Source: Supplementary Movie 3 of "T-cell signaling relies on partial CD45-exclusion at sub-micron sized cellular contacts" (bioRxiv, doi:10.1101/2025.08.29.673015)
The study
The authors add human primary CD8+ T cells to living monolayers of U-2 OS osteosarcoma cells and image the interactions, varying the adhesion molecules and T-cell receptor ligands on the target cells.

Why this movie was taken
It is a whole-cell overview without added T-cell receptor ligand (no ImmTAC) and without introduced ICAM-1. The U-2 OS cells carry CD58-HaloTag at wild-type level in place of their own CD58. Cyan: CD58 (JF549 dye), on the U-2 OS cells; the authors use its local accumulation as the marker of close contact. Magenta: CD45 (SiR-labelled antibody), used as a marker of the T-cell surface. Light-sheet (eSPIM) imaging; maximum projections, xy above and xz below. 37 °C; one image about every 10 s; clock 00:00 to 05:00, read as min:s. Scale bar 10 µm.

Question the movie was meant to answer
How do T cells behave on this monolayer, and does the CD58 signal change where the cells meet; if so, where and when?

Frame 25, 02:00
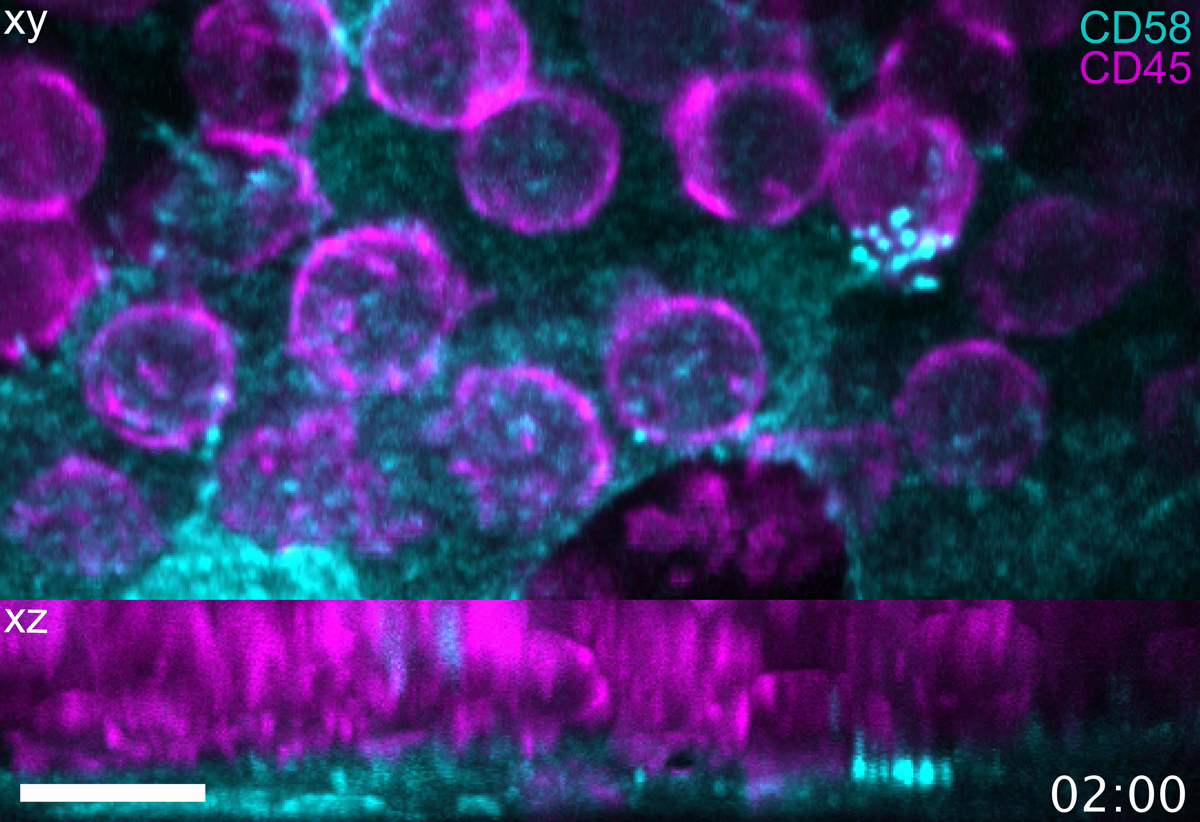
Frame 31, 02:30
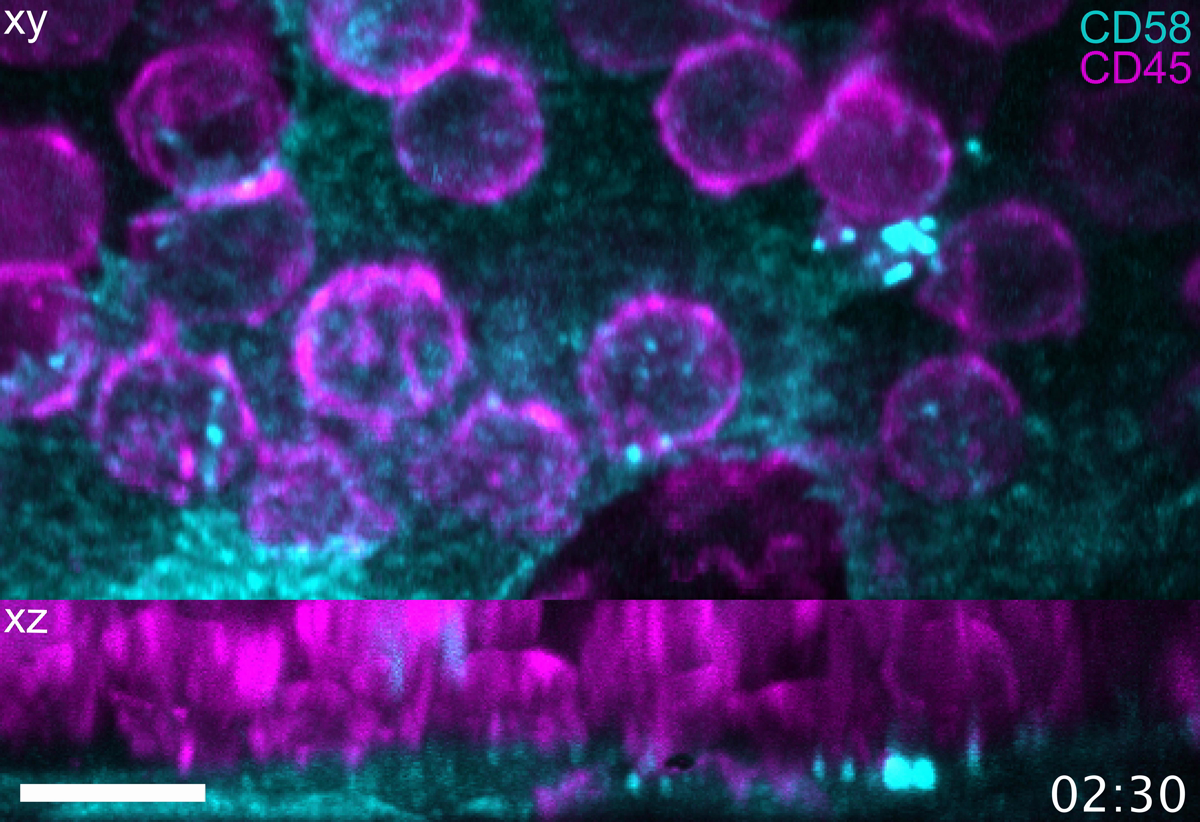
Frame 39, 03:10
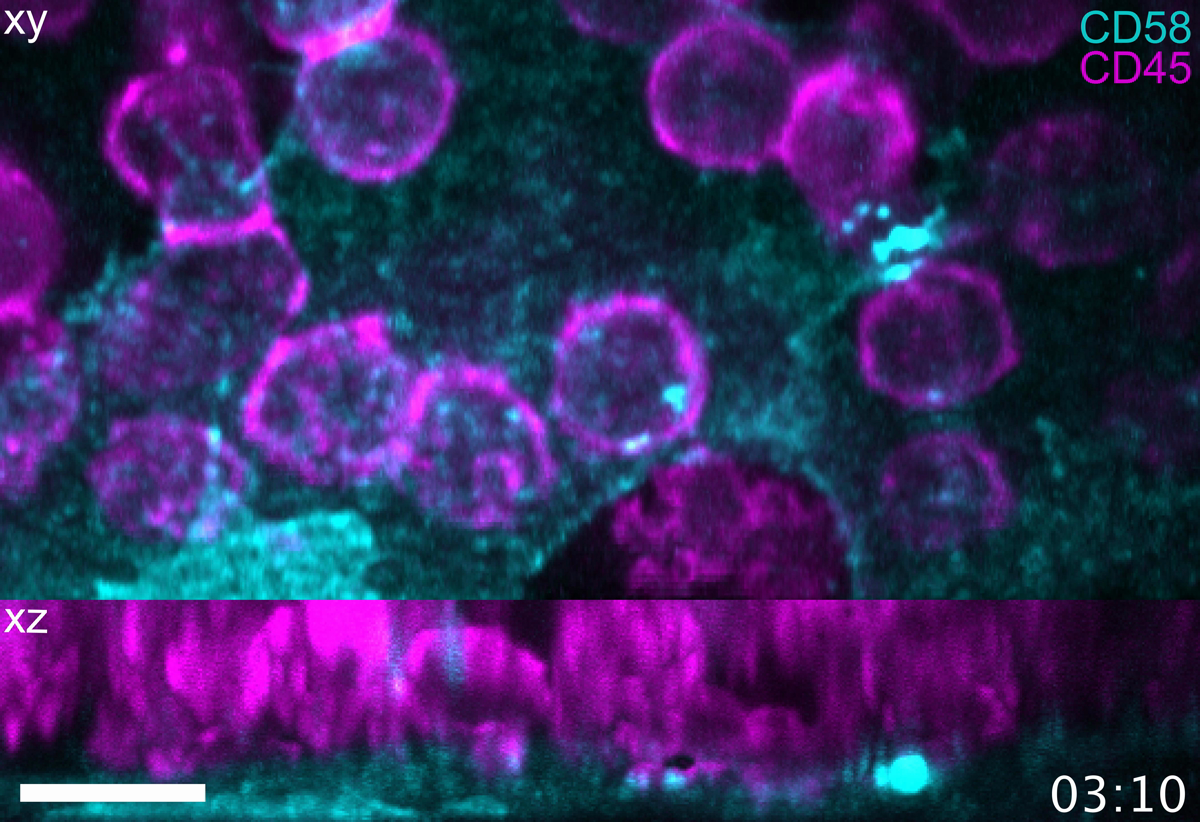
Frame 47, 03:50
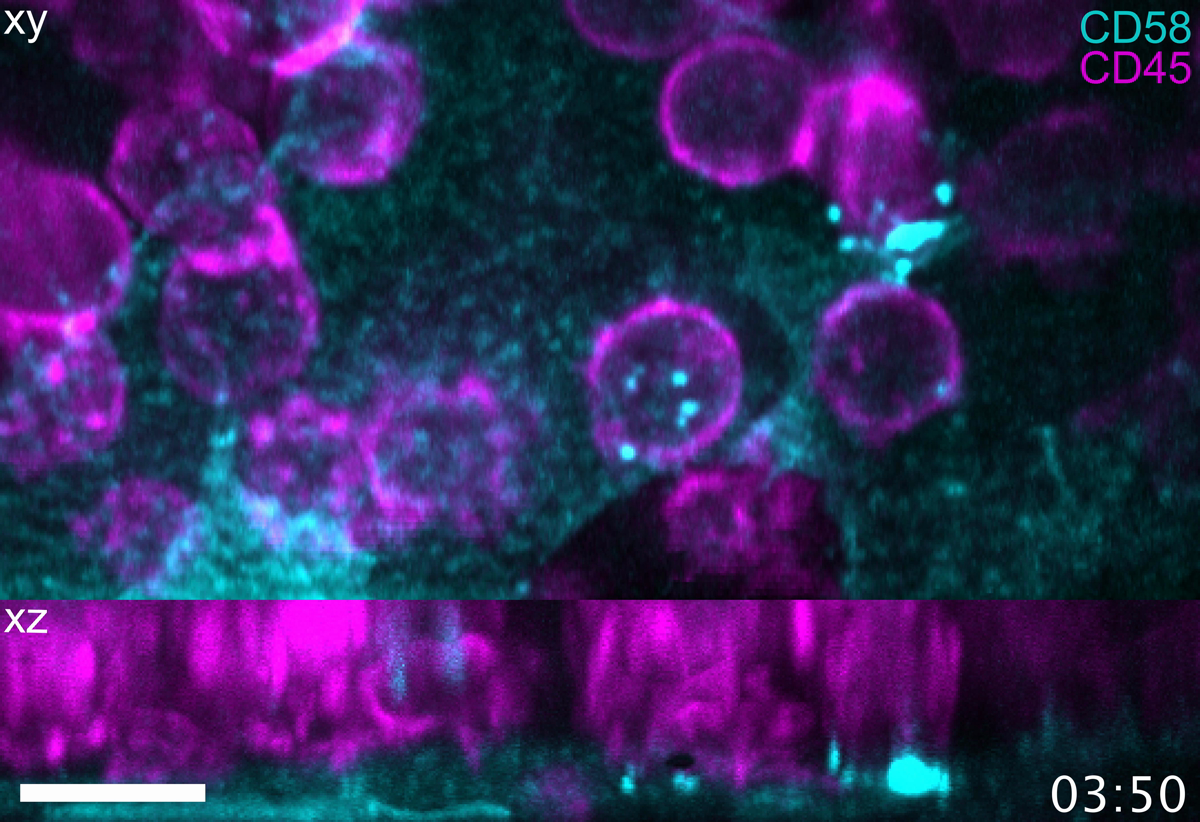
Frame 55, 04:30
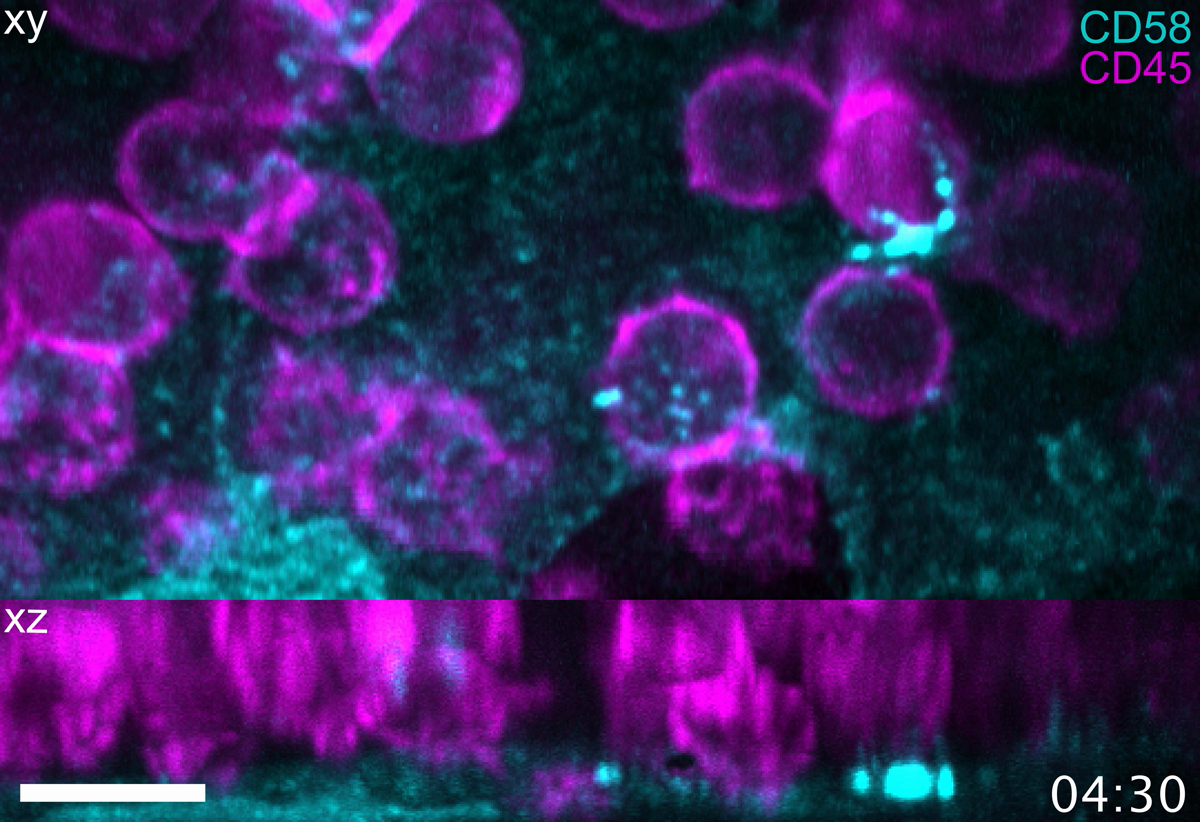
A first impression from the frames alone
CD58 stays concentrated under a dim T-cell foot after the bright cell body has moved off. In the frames, the CD58 cluster stays within about 2 µm of its place while the bright CD45 rim slides away, and a dim CD45 lobe still covers the main patches. The second cell repeats this at the end. It is known that CD2 can trap diffusing CD58 and that bulky CD45 tends to leave narrow gaps. My inference is a thin adhesive foot, low in CD45, that tethers the cell without stopping the body. Thin membrane alone would also look dim, so exclusion is not shown.

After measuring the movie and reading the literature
T cell leans away from a fixed adhesion patch
One T cell that had gathered CD58 into a patch on the target cell shifted its round body a few micrometres away and then came part of the way back, while the patch stayed put beneath a fainter lobe of the cell; what holds it there was not tested.

The tests that would show the cause (CD2 block, CD2 label, membrane dye, single planes) cannot be run on these files. What follows is what was seen, in 1 cell fully and in 1 other partly.

By eye, one T cell in the upper row gathers CD58 puncta from about 00:40 and merges them at one edge. A circle fitted to its CD45 body moves up to 5.4 µm from its 01:50 position by 03:30, while the patch moves at most 0.8 µm, with target drift up to 0.6 µm. In 10 of 10 images from 02:30 to 04:00 the whole patch lies outside the circle. The distance is softer than that number: the body is elongated then and the circle shrinks onto its upper part, and by simple brightness the patch is only 0.7-2.0 µm from the bright body. The patch is 5.1-7.5 µm² in this period, with a dip at 03:40, and is not lost. A dimmer lobe links it to the body before any neighbour touches it, though 17-26% of patch pixels are poorly covered at 04:10-04:30. The body then comes part of the way back and covers 41-53% of the patch.

The second cell separates from one patch for about 20 s, to 2.1 µm, but that patch creeps 1.2 µm and other puncta stay under the body. It does not show a fixed anchor.

The likely picture is an attached pole with a body leaning over it, moved by itself or by the crowd. Much of the apparent distance may be tilt and stretch in projection. CD2 is a plausible bond but was not tested.

The claim that the foot is low in CD45 is not supported: 6 of 10 patch/lobe ratios are above 1.05 and 3 of 10 below 0.9. A similar test in the ICAM-1 movie gives no consistent dip, so this view cannot decide it.

A full swing was seen in 0 of 4 other movies opened. Movie 7 has one partial likeness, with a wandering, finally shrinking patch under a bright lobe, which speaks against dimness as a rule. The ICAM-1 movies were judged by eye only.

Fig. S4n of the paper, 160 s, shows this moment; the text read does not discuss it, and Fig. 2 plots other quantities. The nearest opened papers, PMC10036606 and PMC11969063, describe the same CD2/CD58 contacts on model surfaces. Anchored extensions are known in other blood cells from abstracts. What remains new is one time course.

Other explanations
1) Projection of a tilted or stretched cell: partly the same as the best reading; it fits the shrinking circle and the smaller threshold distances. The contact need not differ from an ordinary one seen from an angle. About 50% that it explains most of the apparent distance.
2) Detached membrane or CD58 left behind: against, the lobe is continuous and the body comes partly back; 5% for cell 1, about 20% for cell 2.
3) The lobe belongs to the lower-right T cell: against, the lobe is joined to the upper body at f25-29. From about f31 that neighbour touches the patch and may share the contact; 15%.
4) A target-cell ruffle: against, by eye the puncta form and merge under the T cell from 00:40; 5%.
5) CD45 exclusion adds to the dimness: not testable here; 25%.
6) Artefact: drift up to 0.56 µm in x is similar to the patch movement; the display channel is saturated in 4-12% of patch pixels. Neither makes the body shift.
These overlap and do not sum to 100%.

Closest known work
Nearest opened: PMC10036606 (keyword passages only; no hit for uropod, tether, trail or left behind outside the references). Same: small CD2/CD58 close contacts that exclude CD45. Differs: model bilayers; no body displacement in what I saw.
PMC11969063 (opened, passages): review of the same contacts; no displaced body in the passages read.
Abstract or opening only, not opened: PMC3656870 (monocyte arrest by individually anchored membrane tethers; integrin), PMC13385270 (platelet tethers stay while the body detaches; integrin, flow), PMC6128830 (T cells leave microvillar particles on targets; here the cell stays joined), PMC8222282 (CD45 pre-excluded from microvillus tips).
Recalled from memory, not found by search: a report that CD2 moves to the uropod during T-cell scanning; if right, a CD2-rich rear anchor is expected.
Left as new: only the time course in one cell, of a CD58 patch that keeps its place while the body leans off and partly returns.

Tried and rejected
Distance-transform body tracking lost the cells; replaced by a ring fit checked on overlays. That fit is poor on the elongated body at f41-49, and wrong for cell 2 at f25 (not used). CD45 exclusion in the lobe: no consistent dip, 6 of 10 ratios above 1.05; the comparison in Movie 4 found none either, so the method cannot decide. First Movie 7 seed failed, redone; its late frames may jump to other signal. My first draft gave the uncovered patch as 7-8 µm² and left out the dip to 5.1, the threshold distances and the Movie 7 wander; corrected here.

